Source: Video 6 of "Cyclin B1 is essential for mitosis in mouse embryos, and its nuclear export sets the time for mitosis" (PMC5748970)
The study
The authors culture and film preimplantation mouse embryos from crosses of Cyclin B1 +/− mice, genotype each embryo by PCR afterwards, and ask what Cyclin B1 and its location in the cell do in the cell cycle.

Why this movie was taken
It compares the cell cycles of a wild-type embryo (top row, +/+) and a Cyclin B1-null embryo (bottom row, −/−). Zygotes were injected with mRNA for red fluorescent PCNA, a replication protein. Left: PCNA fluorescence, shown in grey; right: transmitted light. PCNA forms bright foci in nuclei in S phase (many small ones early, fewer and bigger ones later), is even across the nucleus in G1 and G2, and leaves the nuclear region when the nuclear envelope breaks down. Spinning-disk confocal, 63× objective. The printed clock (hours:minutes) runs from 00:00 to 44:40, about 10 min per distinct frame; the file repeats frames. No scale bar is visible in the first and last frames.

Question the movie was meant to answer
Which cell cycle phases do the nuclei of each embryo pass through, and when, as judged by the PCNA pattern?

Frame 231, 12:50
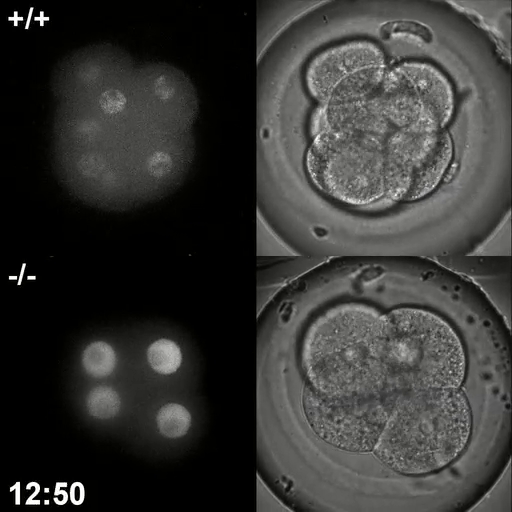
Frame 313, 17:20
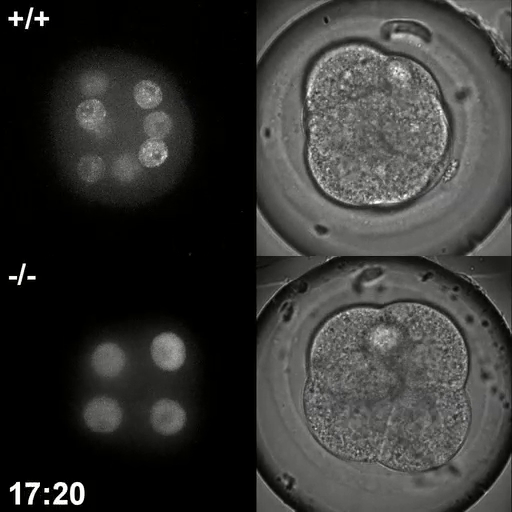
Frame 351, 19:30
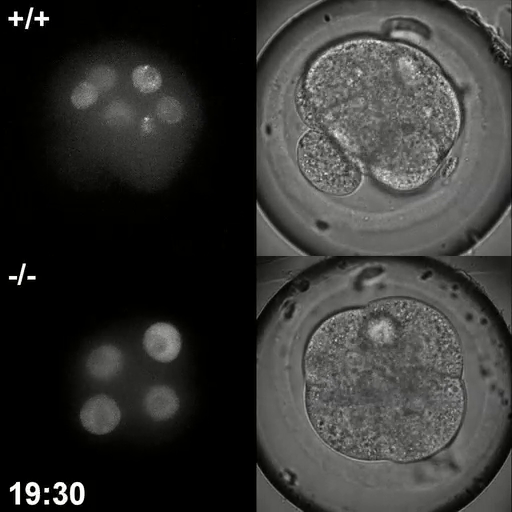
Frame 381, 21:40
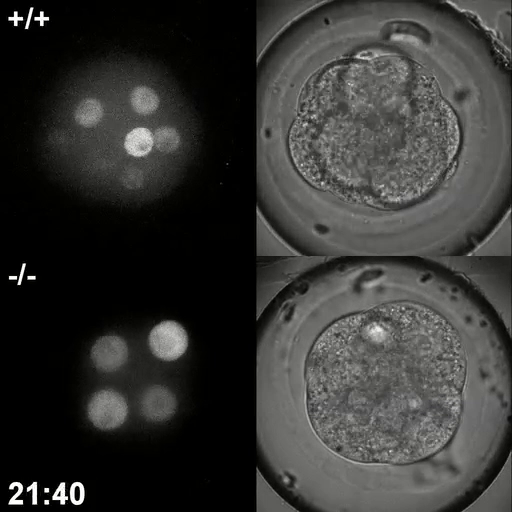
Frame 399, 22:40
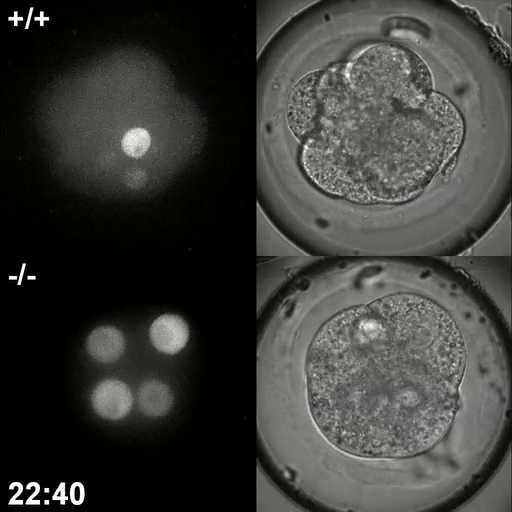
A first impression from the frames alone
Null blastomeres finish four-cell S phase, then all stop before mitosis for about 27 hours. Seen: late-S foci clear by 11:50 and 12:10. All four nuclei then keep even PCNA without breakdown until 39:20; the fourth is hidden for a while by overlap. Wild-type nuclei go from last foci to breakdown in about 2–2.5 h at the four- and eight-cell stages. The same null embryo had just completed two-cell mitosis in about 50 min per cell, so capacity is lost within one cycle and in every cell. Inference: maternal Cyclin B1 falls below the entry threshold and the other cyclins cannot replace it. The all-or-none switch between consecutive cycles is the notable part. This is the contrast the movie was made to show, in one embryo per genotype.

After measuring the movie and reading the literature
Cyclin B1-less four-cell embryos replicate, then stop dividing
In the one filmed mouse embryo lacking its own Cyclin B1 gene, all four cells keep intact nuclei for about 27 hours after DNA copying ends in the two cells where it can be seen, just as the source paper reports.

The observation is real, and it is the paper's own headline result. Three things were not and cannot be tested in this movie: Cyclin B1 protein per cycle, Cdk1 activity and DNA content.

In the one Cyclin B1-null embryo, both two-cell blastomeres enter mitosis, at 01:30 and 03:00, and split about 50 minutes later. In the two right-hand four-cell nuclei PCNA forms many spots, then a few large ones; the last vanish at about 11:40 and 12:20. A focus index falls from 0.35 and 0.24 to 0.09-0.13. The two left-hand nuclei are too blurred, so completion of S phase is seen in two of four cells.

Then none of the four nuclei breaks down until 39:20. One is covered for about an hour, but a single nucleus re-emerges, so a hidden division is unlikely. The same view does show breakdown at the two-cell stage. Two wild-type four-cell nuclei take 2.3 to 2.8 hours from last focus to breakdown, consistent with the paper's mean of about 160 minutes.

The arrest repeats in two of two movies of untreated nulls, and in the uninjected half of the Video 9 embryo while the Cyclin B1-injected half divides. Injury or the PCNA label is therefore unlikely.

The first reader's explanation, exhausted maternal Cyclin B1 that other cyclins cannot replace, is the authors' own. It is supported by rescue, mRNA levels, the B1/B2 double null and a threshold measurement in which entering and non-entering cells do not overlap. Much of the proposed checking was done, including Wee1 inhibition, which fails in 12 of 13 nulls. Against a strict all-or-none loss, five of six labelled nulls partly condense their chromosomes, okadaic acid breaks the envelope in most null cells, and a few blastomeres divide once more. Full entry looks thresholded; early steps are graded.

Fig. 2B shows this same embryo at the same clock times, its insets ending at 39:20. Ten minutes later that nucleus loses its PCNA, the cell rounds up, and a small lumpy body appears. The passages I read do not discuss this. Late failed entry or cell death both fit; without a chromosome marker the movie cannot tell, and death is the more cautious reading.

Verdict: observation confirmed with corrections, explanation largely right but broader than this embryo shows, and fully reported in the source paper.

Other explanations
DNA damage or unreplicated-DNA checkpoint: about 4%. For: two of four nuclei not resolved in S phase, no DNA content. Against: foci end normally in two; Wee1 inhibitor cuts control G2 to 31 min but fails to give normal mitosis in 12 of 13 nulls.
Light damage or culture failure: about 3%. For: single embryo, long imaging. Against: the wild-type row forms a blastocyst, Video 1 arrests without fluorescence, and Cyclin B1 mRNA rescues. Identical illumination of the two rows is not stated.
RFP-PCNA overexpression: about 2%. For: null nuclei are brighter than wild-type. Against: H2B-RFP and transmitted-light nulls also arrest.
Breakdown missed through focus, bleaching or overlap: under 2%. For: one nucleus hidden about 1 h. Against: a single bright nucleus re-emerges, frames are 10 min apart, and breakdown is detected at 01:30, 03:00 and 39:30.

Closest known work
PMC5748970 (opened, source paper, the only paper opened): same embryo, same finding, same explanation; nothing of the reported finding is left as new. Only the 27 h figure for this embryo is not put into words in what I read. PMC5680922 (search abstract only): Cyclin B1 deletion stops proliferation of mouse germ-line cells; same gene requirement, different tissue, with apoptosis. PMC3887112 (search abstract only): Cyclin B1 depletion by a parvovirus prevents mitotic entry; similar block, different cause.

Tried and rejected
A nearest-peak tracker lost nuclei during jumps (rows after breakdown in a check are background or a neighbour) and was used only where position was stable. Local coefficient of variation barely separated foci from noise; a band-pass focus index detects the visible foci, but not in the two blurred left nuclei. A second round of foci was looked for and not found in the in-focus nucleus. The index of 0.10-0.16 in the late lower-left nucleus goes against strictly even PCNA and is put down to its nucleolus by eye only. Repeated frames removed: 267 of 399 decoded frames are distinct. My first report said the switch wording simply goes too far; Fig. 4A,B supports a threshold for full entry, so this is narrowed.

